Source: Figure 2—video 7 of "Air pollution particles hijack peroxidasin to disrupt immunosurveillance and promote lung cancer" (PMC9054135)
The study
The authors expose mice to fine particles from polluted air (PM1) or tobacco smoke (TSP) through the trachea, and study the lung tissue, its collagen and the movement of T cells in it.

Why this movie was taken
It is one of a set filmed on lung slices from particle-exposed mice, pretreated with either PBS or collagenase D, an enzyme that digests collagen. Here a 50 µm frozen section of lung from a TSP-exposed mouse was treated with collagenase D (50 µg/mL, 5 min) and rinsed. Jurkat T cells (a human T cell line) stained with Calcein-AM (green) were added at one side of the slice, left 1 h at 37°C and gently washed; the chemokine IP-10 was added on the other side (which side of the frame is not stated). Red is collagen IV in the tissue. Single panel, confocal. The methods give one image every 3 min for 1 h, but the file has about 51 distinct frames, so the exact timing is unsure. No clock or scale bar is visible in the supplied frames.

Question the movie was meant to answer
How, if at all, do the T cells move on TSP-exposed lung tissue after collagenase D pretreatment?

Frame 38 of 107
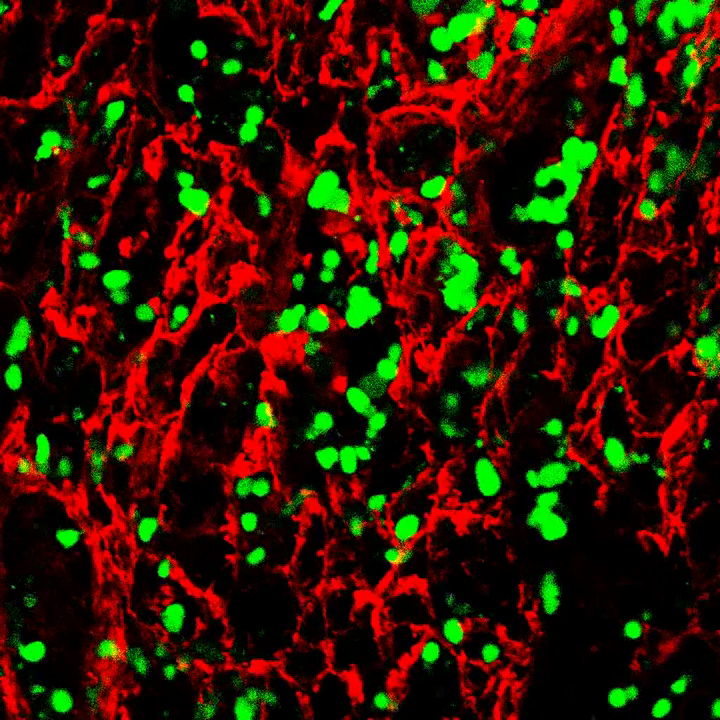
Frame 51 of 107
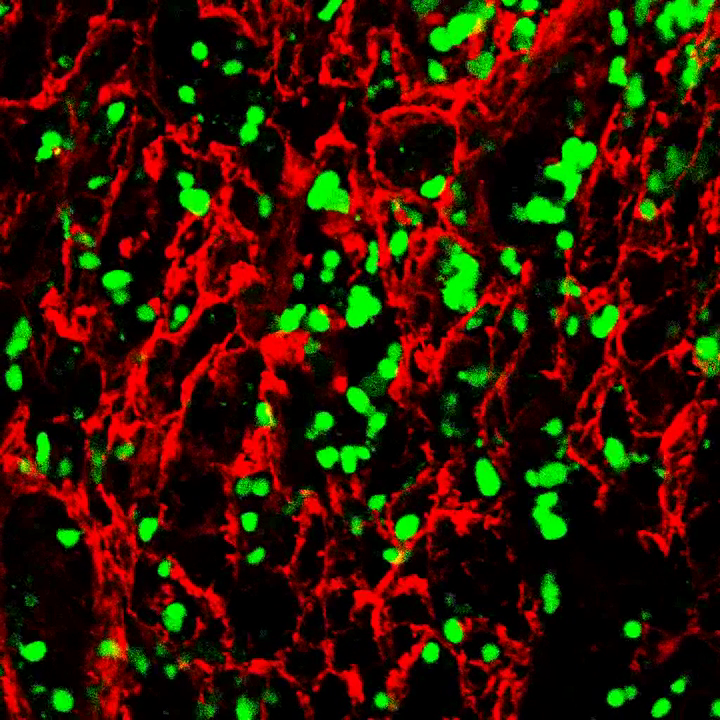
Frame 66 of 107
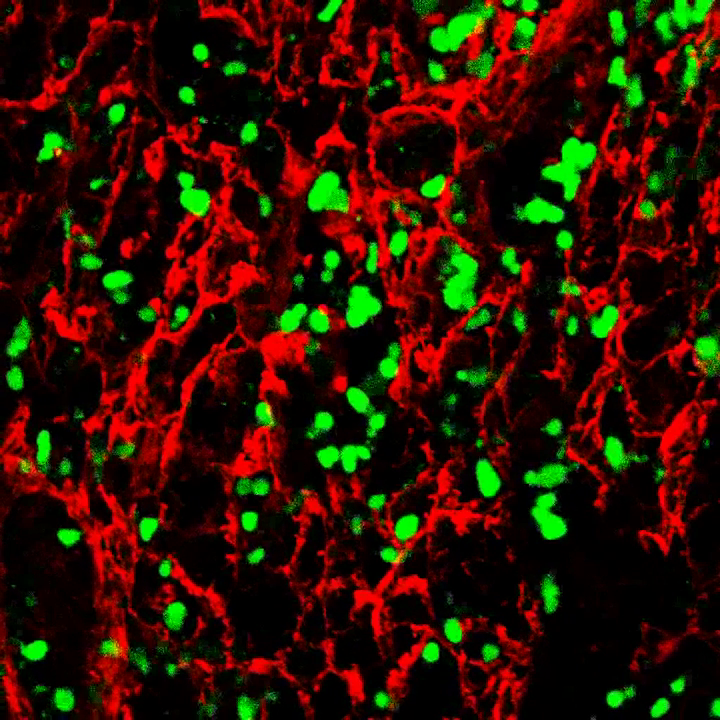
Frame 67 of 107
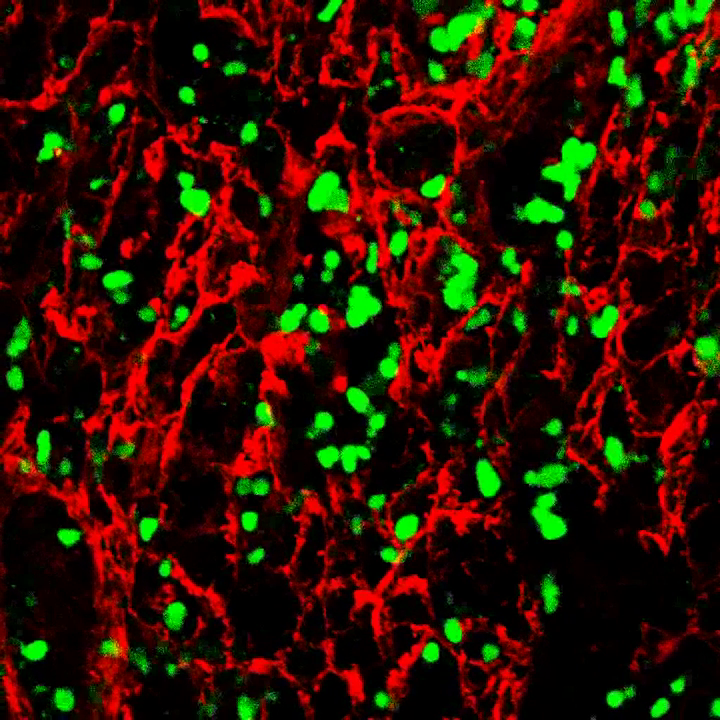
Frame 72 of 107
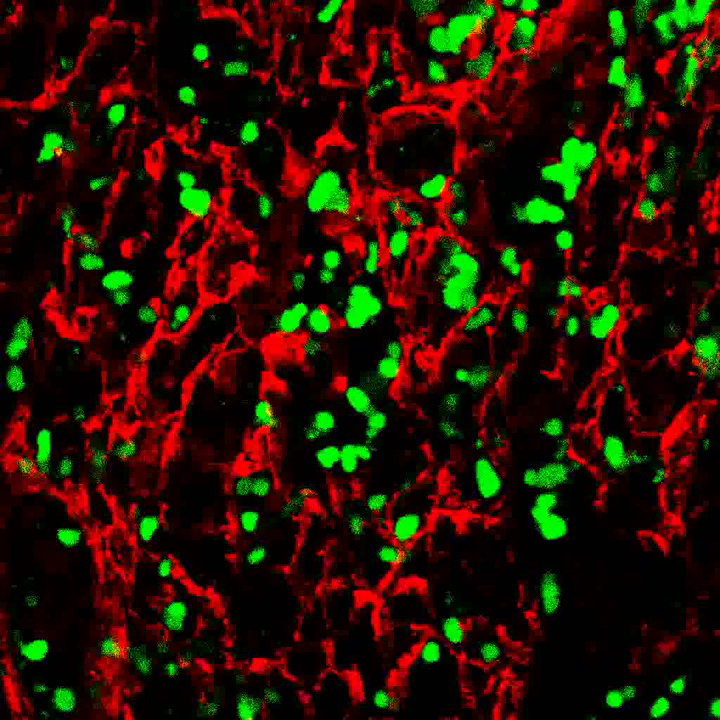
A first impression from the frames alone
A T cell appears to come into the imaged plane beside a collagen IV strand while the rest of the field fades. Frames: this site holds little or no distinct calcein signal in the early close-ups. A faint slanted body shows around frames 38-41, and by frames 58-102 it is a clear, tapered cell lying along the strand. The notes report only losses, so they missed this gain. Bleaching cannot make a cell appear, and no cell of this shape is seen crossing the plane to reach the site. Inference: this is one of the best candidates for live movement in depth, with the cell rising or sinking next to a strand and lining up with it. It could also be local settling of the slice that brings a stationary cell into focus.

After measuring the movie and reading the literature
T cell tip, then body, comes into view
In one place in an enzyme-treated lung slice, a thin tip and then a cell-sized body appeared over about 20 minutes beside a collagen strand that did not move sideways, so this one T cell probably moved or changed shape, but a single imaged plane cannot show whether it came from above or below.

What cannot be decided comes first. The movie is one plane, without a z-stack, fixed-cell control or viability marker. Movement in depth, guidance by collagen and an effect of the enzyme are therefore untested for this event, and it is a single event: of 8 gain sites viewed closely, 1 showed a tip and then a body.

The gain itself is real. Beside an oblique collagen IV strand, below a large T cell cluster, green signal rises while the field fades. The file holds 18 distinct images, about 51 min at the stated interval. Until frame 23 the site holds only dim haze touching the cluster. A thin tip appears at frames 23-29 and points down-left along the strand; by frame 59 a tapered body of about 30 x 14 px is present and stays about that size for the last 24 min. Tip signal goes from about 3 to 105 while a neighbouring cell falls from 184 to 74.

Sideways tissue motion does not explain it. The left of the slice slides by up to 8.5 px, and dragging the first image along with the collagen gives 45 gain sites against 49 real ones, so much apparent cell movement in this movie may be passive. In the 58% of the field that stays still, the count is 21 real against 0 expected; at this site the tissue moves 0.28 px and no gain is expected. The strand does not blur.

Several results weigh against a confident 'arrival from depth'. In 48 of 49 gain sites, this one included, signal was already present next door, so spreading would do. Dim cells nearby fade faster than bright ones, and 43 of 49 gains reach half height in images 7-12; slow settling of loose cells could do both. The thresholded tip stands alone at frame 53, so haze and tip may be separate bodies. A round knob on the cell below (9 to 181) looks like a bleb as much as a protrusion. A live cell moving or changing shape remains most likely, about 65%.

Across movies the picture is mixed. Still-tissue gains number 21 with collagenase and 1 with PBS for TSP; for PM1 the PBS movie cannot be tested. Gains per cell favour collagenase, but tracked displacement in the PM1 pair goes the other way, and untreated TSP video 3 also has 19 gains.

The paper reports recovered migration as in-plane tracks and averages, not this cell. T cells moving along collagen in slices are known (PMC4600956). The tissue sliding is the more useful warning.

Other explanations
1. Passive settling, sinking or rolling of a loosely held cell without sideways tissue motion (about 20%). For: the cell touches the cluster, nearby dim cells fade fast, the cluster's near edge dims late, and the gains bunch in time. Against: a thin tip comes first, the final shape is tapered, and the strand does not blur.
2. Sideways tissue motion (about 3% here). The left of the slice slides up to about 8.5 px and the warp alone gives 45 gains against 49 real over the whole movie, so it explains many other gains. Here the tissue moves 0.28 px and the warp predicts none.
3. Bleb, swelling or dye transfer from a damaged cell (about 10%). For: no viability marker; the knob on the cell below is round and bleb-like. Against: the site's body is tapered, near cell size and stable for about 24 min.
4. Two separate bodies, a haze and an unrelated tip, rather than one cell. At frame 53 the thresholded tip is the largest piece on its own. Not excluded; included in the doubt above.
5. Bleaching, display or compression (about 1%). The main compression change is at frame 72, after the rise.

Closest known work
Nearest opened: PMC4600956. Resident CD8 T cells in fresh human ovarian and lung tumour slices; collagen density and orientation control movement, many motile cells follow fibres, and many superficial cells are round and immobile. Same: T cells moving among collagen in slices. Differs: z-stacks every 15-30 s, fresh tumour tissue, resident cells; no collagenase in the passages read. Left as new: only this single example with Jurkat cells on collagenase-treated, smoke-exposed mouse lung. Not opened: Salmon et al. 2012 (J Clin Invest; cited by the source paper), PMC4652551 (meeting abstract), PMC8344977 (pancreatic cancer; collagen organisation did not change T cell orientation).

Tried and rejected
Global drift and strand refocusing: not found. A smoothed optical-flow warp gave 50 'passive' gains but overestimated motion at the site (0.5-0.65 px), so tile registration replaced it. Whole-field gain counts as proof of motility: rejected, since tissue motion predicts 45 of 49.
Collagenase as the cause: not established. Matched gains per cell favour it (46/114 and 98/117 versus 3/54 and 8/51 with PBS), but these are not corrected for tissue motion, and the share of tracked cells moving over 0.3 diameters does not: 0.27 and 0.06 with collagenase, 0.05 and 0.18 with PBS. For the PM1 pair the order is reversed. Few cells were tracked in video 4 (17), one movie per group, different pixel size and brightness, and PBS cells were rounder from the start.

